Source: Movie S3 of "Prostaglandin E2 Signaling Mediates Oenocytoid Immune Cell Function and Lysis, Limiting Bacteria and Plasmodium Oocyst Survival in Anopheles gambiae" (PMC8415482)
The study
The authors study prostaglandin E2 (PGE2), a lipid signalling molecule, and a putative receptor for it in the immune cells (hemocytes) of the malaria mosquito Anopheles gambiae. Part of the work films live hemocytes outside the body after adding PGE2 or buffer.

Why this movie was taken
It is the buffer-only condition for granulocytes, a phagocytic hemocyte type; companion movies show granulocytes with 2 µM PGE2, and oenocytoids (another hemocyte type) with either treatment. Hemolymph (about 5 µl) was perfused from naïve 3-4 day old mosquitoes, mixed with an equal volume of 1xPBS (the methods give the control as 0.4% ethanol in 1xPBS), covered with a coverslip and filmed on a Nikon 50i light microscope. No fluorescent marker or label is described for these recordings. Single panel, opening with a title card. Recordings were made for one hour, then cropped and accelerated; the speed-up and frame interval are not given. Scale bar 10 µm.

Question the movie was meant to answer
What, if anything, happens to the shape and integrity of granulocytes over the recording when only buffer is added?

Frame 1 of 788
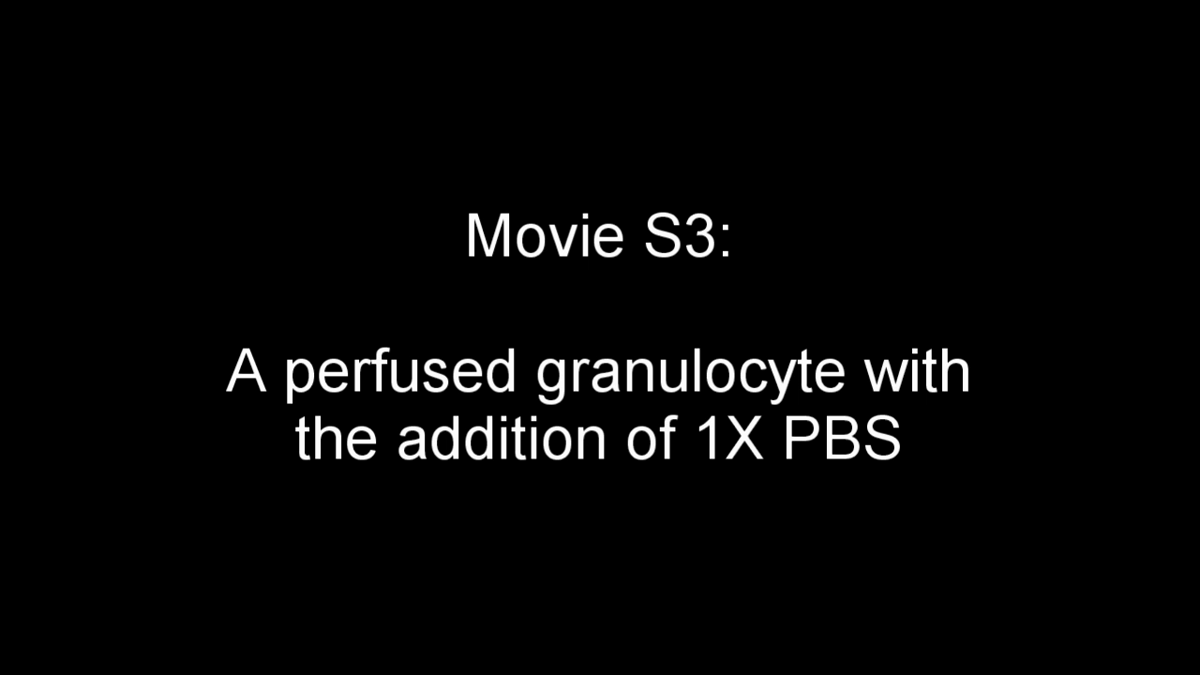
Granulocytes are the main phagocytes of the *Anopheles gambiae* hemolymph, the fluid that bathes the mosquito's organs. Some circulate and others rest attached to tissues. From other work, they bind foreign surfaces through adhesion receptors, spread by pushing out actin-driven lamellipodia and filopodia, and engulf bacteria and other particles into granule-rich cytoplasm. Oenocytoids, by contrast, stay rounder and carry phenoloxidase enzymes for melanization; in other insects, prostaglandins can trigger them to lyse and release these contents. PGE2 is made from fatty-acid precursors and, in animals where its receptors are well characterized, signals through G-protein-coupled receptors that can alter cAMP, calcium and the cytoskeleton.

This movie supplies the baseline for that question, a granulocyte from a naïve mosquito given buffer without PGE2. The cell still faces real stimuli: removal from the body, diluted hemolymph and contact with glass, which alone could prompt attachment and spreading. Any such change here would therefore be independent of added PGE2, whereas swelling, blebbing or rupture would suggest that the preparation itself injures the cell.

No cell is visible yet: the title card only identifies a perfused granulocyte with 1X PBS, so its starting shape and integrity remain unknown. With no label, later evidence will come from outline, granules and membrane continuity.

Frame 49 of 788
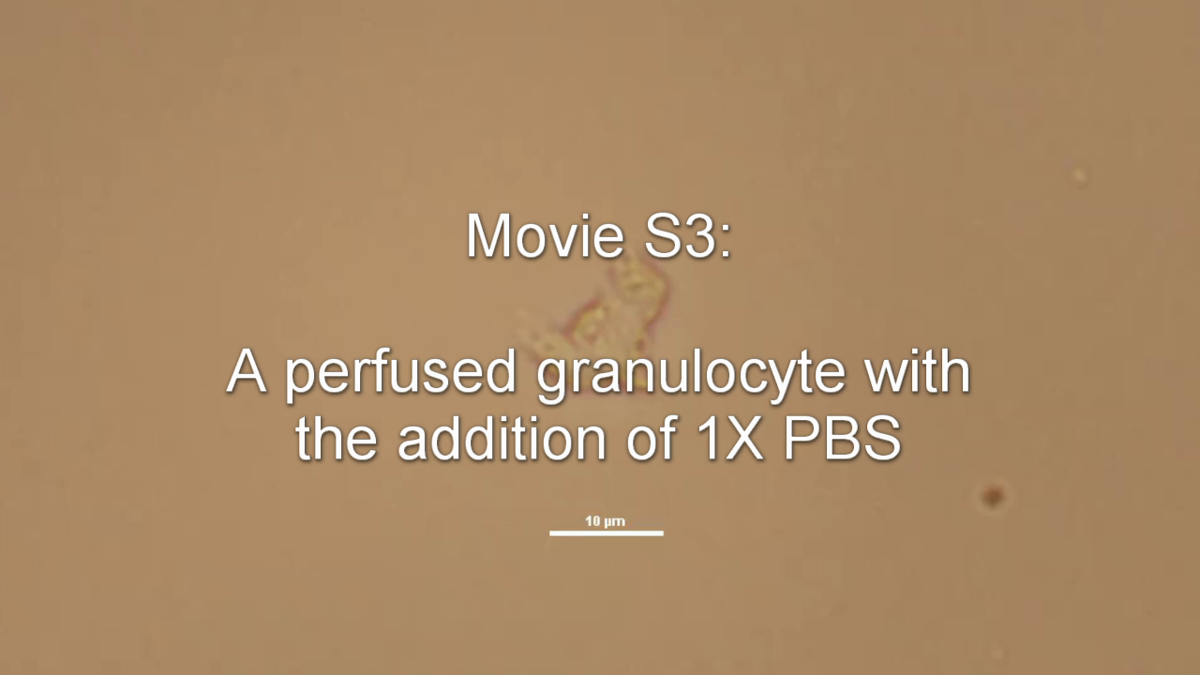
The granulocyte is already irregular and probably attached to the glass when it first comes into view. Its outline, roughly 14 µm across though partly hidden by the title, is angular, with broad lobes, a deep indentation between them and a fainter, ragged extension on one side. A cell floating freely would more likely be rounded, so this shape fits one anchored at several points, with actin pushing the lobes outward and cortical tension drawing in the margin between them. That is inferred from shape alone; uneven retraction or handling during perfusion could give a similar outline.

The cytoplasm holds small refractile bodies, consistent with granules or vesicles, and the visible border looks largely continuous, with no obvious ballooning or spilled contents. Because only buffer was added, this irregular shape cannot be credited to added PGE2. The cell has only just appeared, so no change in it can yet be judged; this is the starting state for later comparison.

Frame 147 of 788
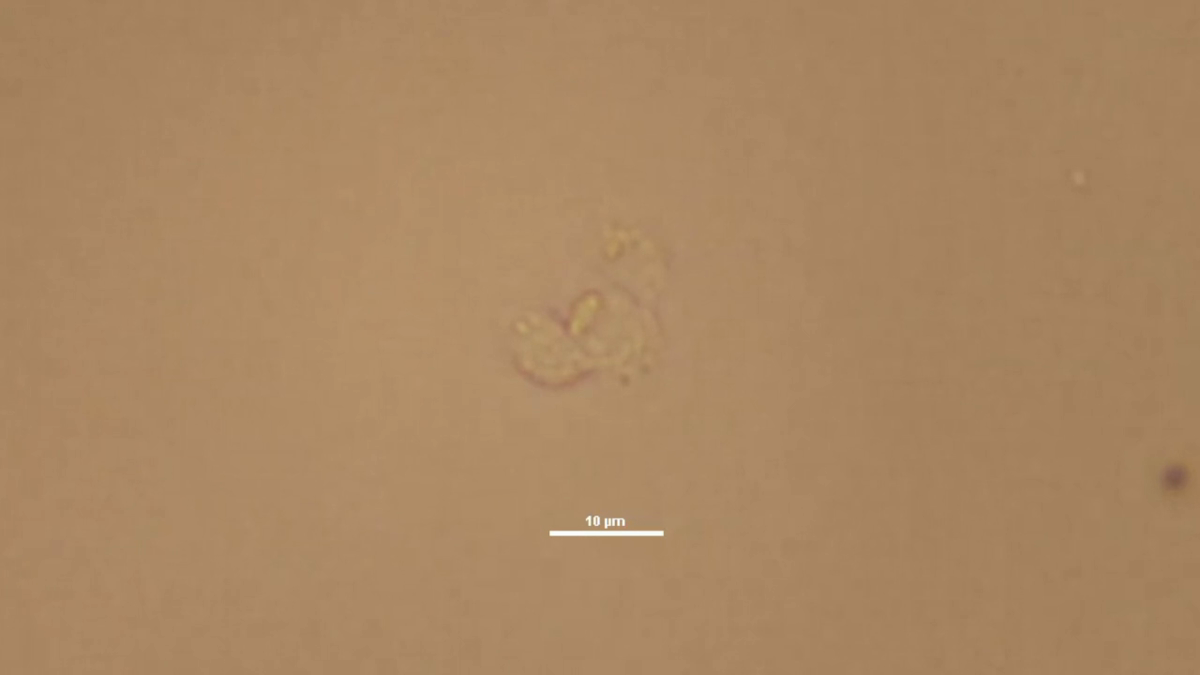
The granulocyte gives up its angular, drawn-in shape and spreads on the glass, even without added PGE2. The concave margin and the pointed corner below it lose their dark rim first, and the corner shrinks away by about frame 100. The upper lobe then pales while its granules move roughly 3 µm away from the cell body, and the body resolves into rounded contours. The cell holds its place while loose particles drift past, which supports the earlier inference that it is attached.

The area enclosed by its traceable outline grows by very roughly 40%, from about 90 to 130 µm². Spreading would explain the gain and the pallor together: actin-driven extension and relaxing cortical tension thin the cytoplasm, so it refracts less light. The rounded area about 5-7 µm across beside the persistent bright inclusion may be the nucleus showing through, or a swollen lobe. Water entry or early membrane damage remains possible. Focus alone is less likely, because the lower lobe keeps a crisp edge after the rest of the rim has faded, and the outline itself changes.

Refractile granules remain within the lobes and no burst is visible, but the upper lobe's border is now too faint to confirm that its membrane is intact.

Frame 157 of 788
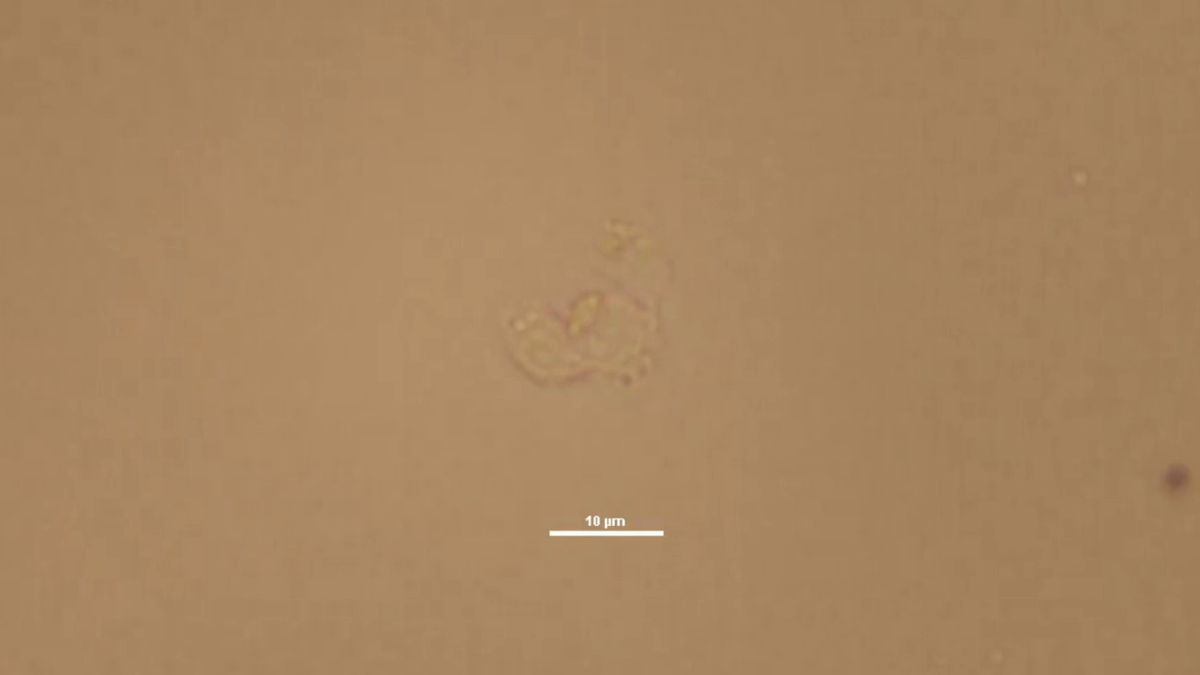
The granulocyte continues to lose optical contrast, and the change now reaches the lobe that had kept a crisp rim. That lobe's dark border weakens by about a fifth, without recovering, and its outer margin shifts outward by less than about 1 µm. The upper lobe's outline is almost gone, leaving its granule cluster nearly where it was.

Continued flattening could explain this: as the edge thins, its refractive step against the fluid shrinks while the denser granules stay visible. Dilution of the cytoplasm through water entry or a leaky membrane would also look this way. The fade reached the different parts of the rim in turn and is steady here, which fits a change in the cell better than a single focus shift.

The central inclusion and the granules along the nucleus-like lobe stay in place, so the contents are still held together, probably by the remaining cortex or by adhesion to the glass. No burst or dispersal of granules is visible, but membrane integrity cannot be confirmed.

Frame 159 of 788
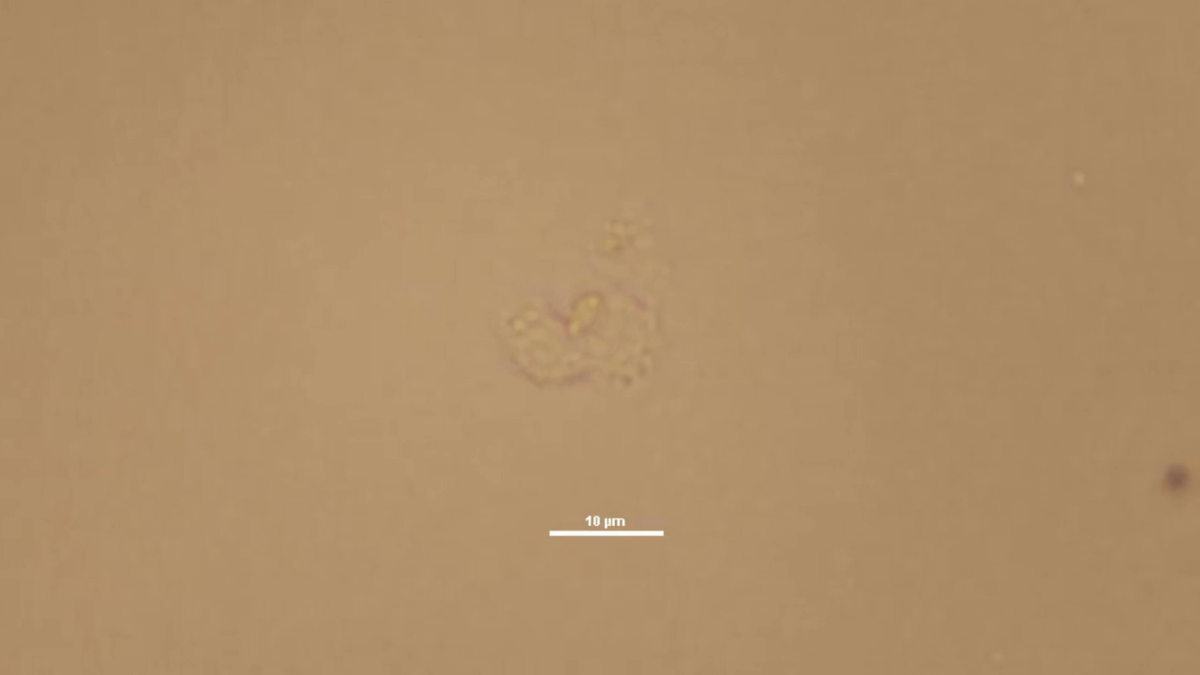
The granulocyte does not visibly change its shape or hold on its contents over this very short interval. The two lower lobes keep the same footprint and the cleft between them. The central inclusion, the granules along the nucleus-like lobe and the separate upper granule cluster also keep their positions, so something, probably adhesion to the glass or the remaining cortex, still holds them in place.

The inclusion looks more uniform and the lobes look softer, but the whole field brightens at once while the lower lobe's rim keeps essentially the same contrast. This small difference therefore probably comes from exposure and is not evidence of further thinning or leakage. Spreading and slow water entry both remain possible explanations for the earlier fading. No bleb, rupture or granule release appears, though the upper lobe's membrane still cannot be traced.

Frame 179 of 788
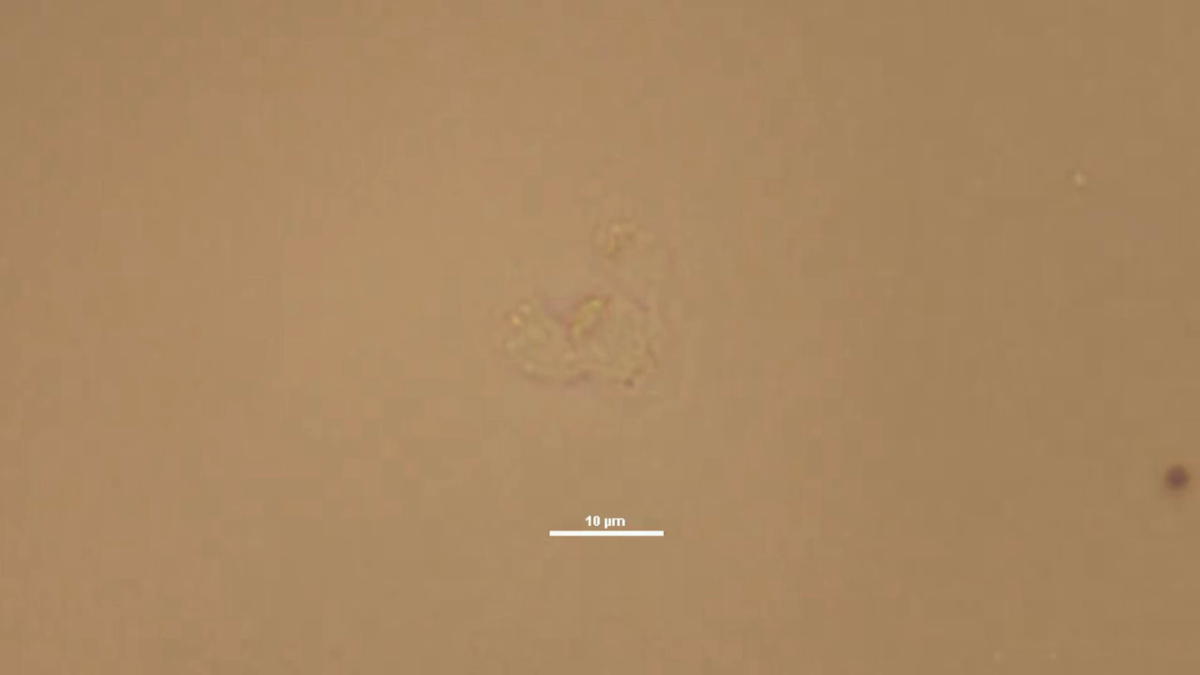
The granulocyte goes on thinning and creeps outward slightly in buffer. The lower lobe that had held its rim longest loses more of its border and inner texture, while the bright granules at the far end of that lobe and the upper cluster each move outward by about 0.5-1 µm. The central inclusion holds its position in the cleft, though its outline is less even.

A very faint contour now runs about 2-3 µm outside the rounded lobe and up toward the separate granule cluster. It is probably the edge of a thin sheet of cytoplasm linking them, a lamella that leaves the granules behind in the thicker centre. Such a rim favours spreading, although it is near the limit of what this unlabelled image resolves, and slow dilution by water entry or leakage could still add to the pallor.

No bleb, sudden collapse or scattering of granules appears, so buffer alone has produced gradual fading and extension rather than an obvious burst. Membrane integrity remains unproven.

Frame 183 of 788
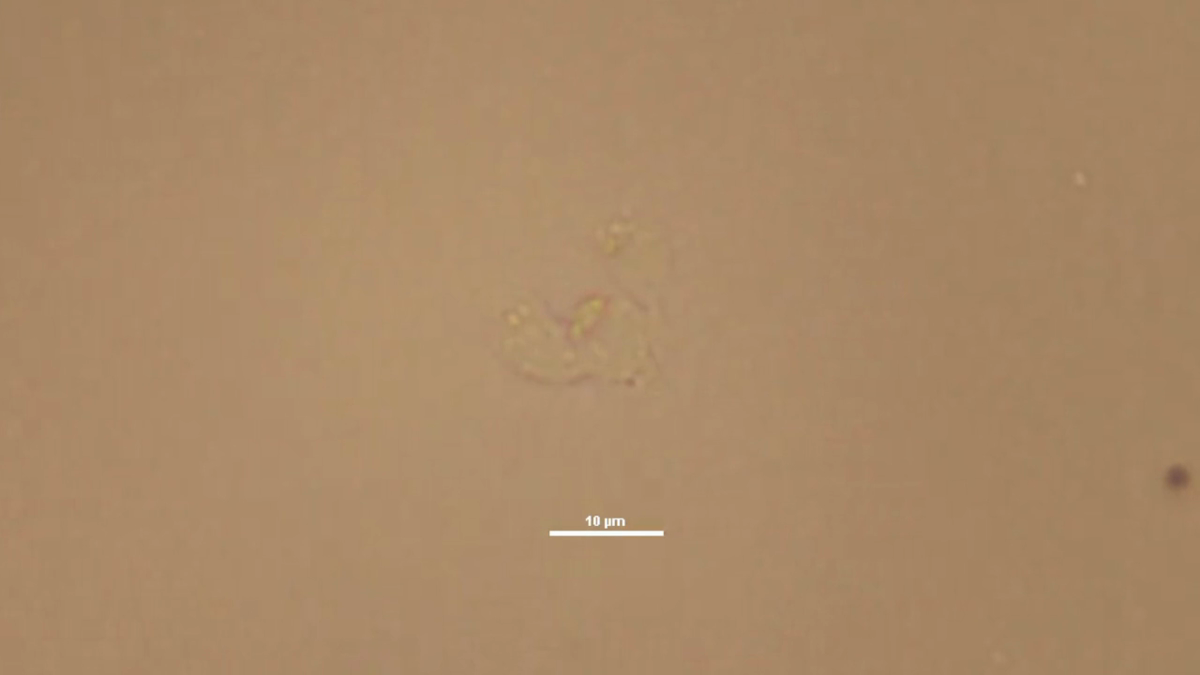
The granulocyte does not measurably change shape over these few frames. Both lower lobes, the cleft between them and the central inclusion keep their positions, and the granules at the far end of the left lobe and in the separate upper cluster have not scattered. Their small differences in sharpness come with a shift in illumination across the whole field, so they are not evidence of further thinning or leakage.

The faint contour outside the rounded lobe is harder to follow in any single view here. Four frames are too few for a sheet of cytoplasm to withdraw without moving the granules, so its loss from sight says more about contrast than about the cell. A slightly pale patch remains beside the upper granules, perhaps thin cytoplasm.

The steady granule positions fit contents still held by adhesion or a remaining cortex, though a leaky cell stuck to the glass could look the same. In buffer, no abrupt rupture is visible here.

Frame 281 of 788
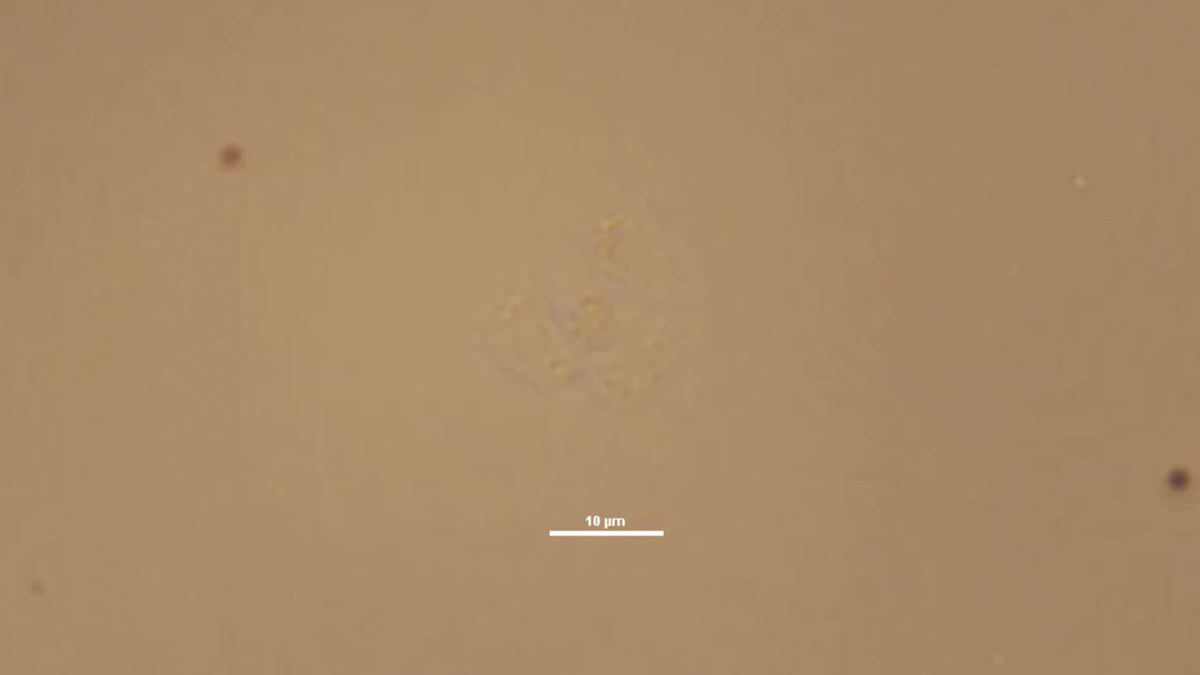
The granulocyte keeps flattening and spreading in buffer. The rim shared by its two lower lobes breaks up and fades while a thin margin moves outward: beneath the right lobe it gains about 1 µm, and it now lies some 2 µm beyond the lobe's outer granules. Granules at the far end of the left lobe move outward by more than 1 µm and the upper cluster by about 1 µm, in different directions, so the whole cell is widening rather than drifting. A faint margin also runs up toward the upper cluster, consistent with a thin sheet linking it to the lower lobes.

Actin-driven extension of an adherent edge would thin the cytoplasm and carry its granules apart this way; in fruit-fly hemocytes, spreading produces a broad lamellipodial fan around the granular body [PMC8728012]. A leaky cell settling onto the glass could look similar. The rounded lobe I called nucleus-like has become speckled throughout, so it is more likely granular cytoplasm, or has granules overlying a nucleus.

The central inclusion stays in place but loses its sharp outline, perhaps as the surrounding cell thins. Loose particles drift past while the granules stay grouped, with no visible burst.

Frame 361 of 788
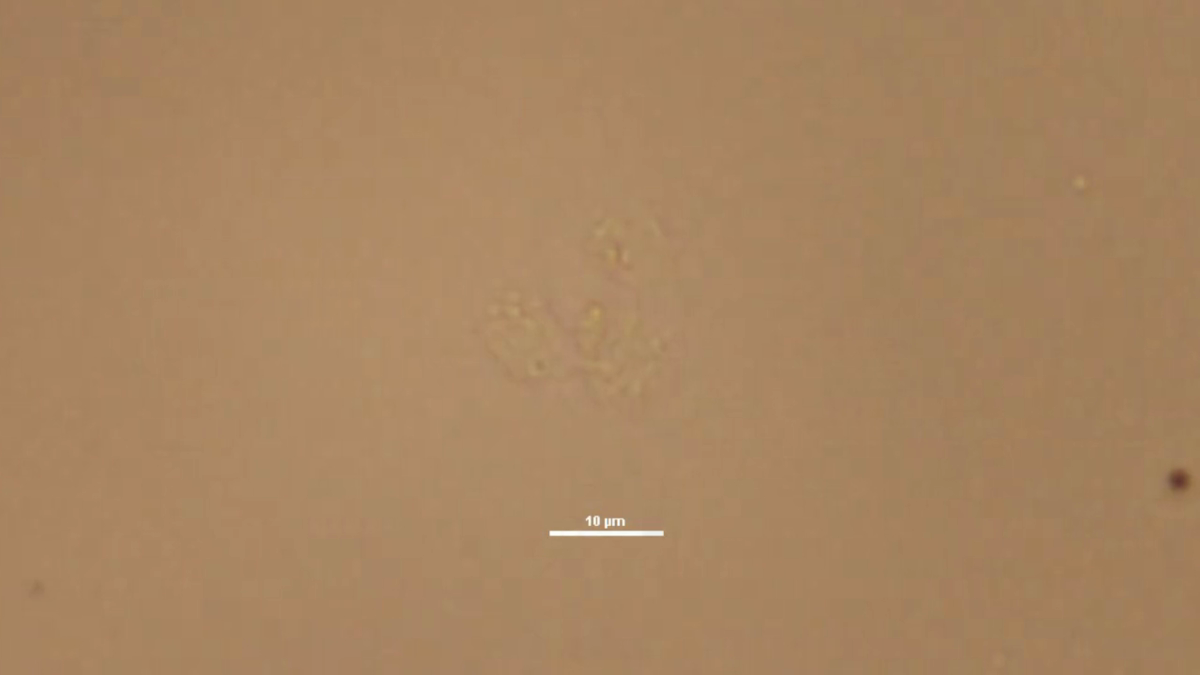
The granulocyte's spreading slows. Its thin outer margin creeps only about 0.2-0.4 µm farther beneath and beside the right lobe, and what is easiest to recognise is its granules. They stay in the same three groups, two lower lobes and the upper cluster, while a loose particle leaves the field. The granules are therefore still retained by adhesion, a residual cortex or a cytoplasmic gel, since freed granules would be expected to jitter apart and drift.

The upper lobe now shows a short curved line about 3-4 µm from its granule cluster. It follows the lobe's outer side, so it is probably part of its rounded border, with pale, granule-poor cytoplasm inside. The central inclusion is still about 4 µm long but stands more upright, with one bright bead at its upper end and a paler body. Sharpness rises and falls repeatedly, so focus may contribute to that look.

Single views barely show the outer margin, but it lies in nearly the same place throughout, which favours a thin living sheet. A leaky, adherent remnant could also keep an outline; buffer alone has produced no visible burst here.

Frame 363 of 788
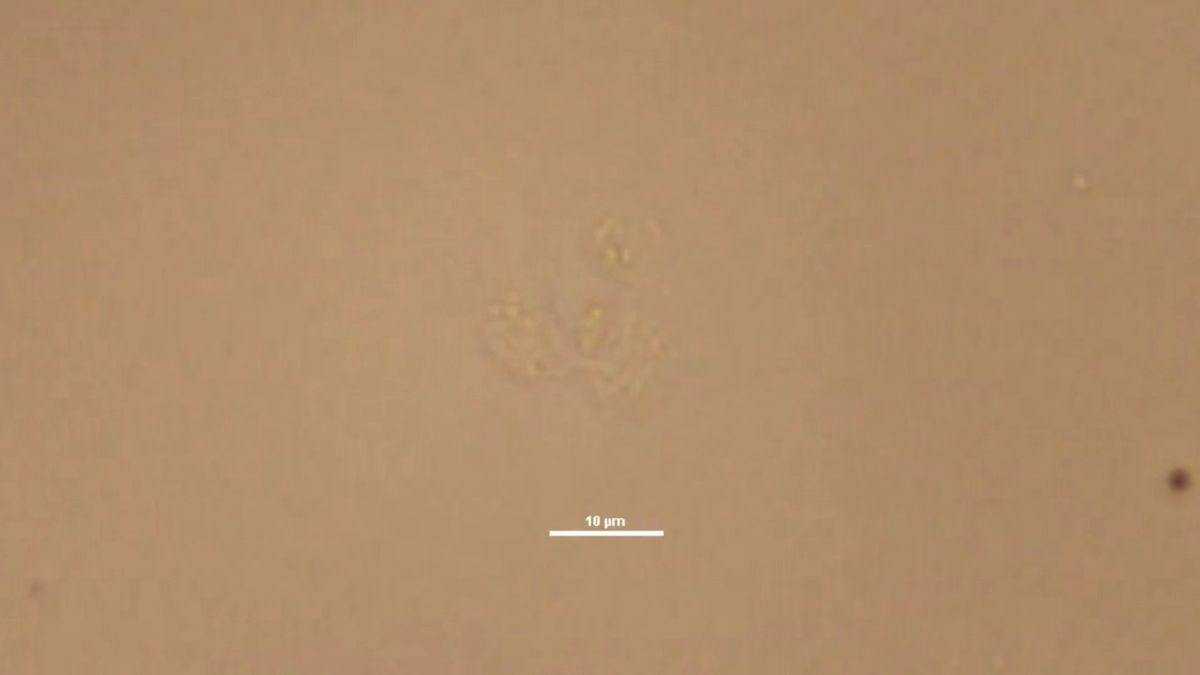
The granulocyte shows no measurable change in shape or contents over these two frames. Both lower lobes, the central inclusion and the upper cluster keep their positions, so the granules are still being held in place rather than dispersing.

The whole field brightens at once. Granules in the left lobe look slightly more distinct, and faint lines stand out along the cleft between the lower lobes and toward the upper cluster. A cell is unlikely to rebuild an edge this quickly, so a change in exposure or focus probably made existing structure easier to see. These lines could be folds or margins of a thin cytoplasmic sheet, but here they are too faint to show a continuous membrane. No bleb or burst appears in buffer.

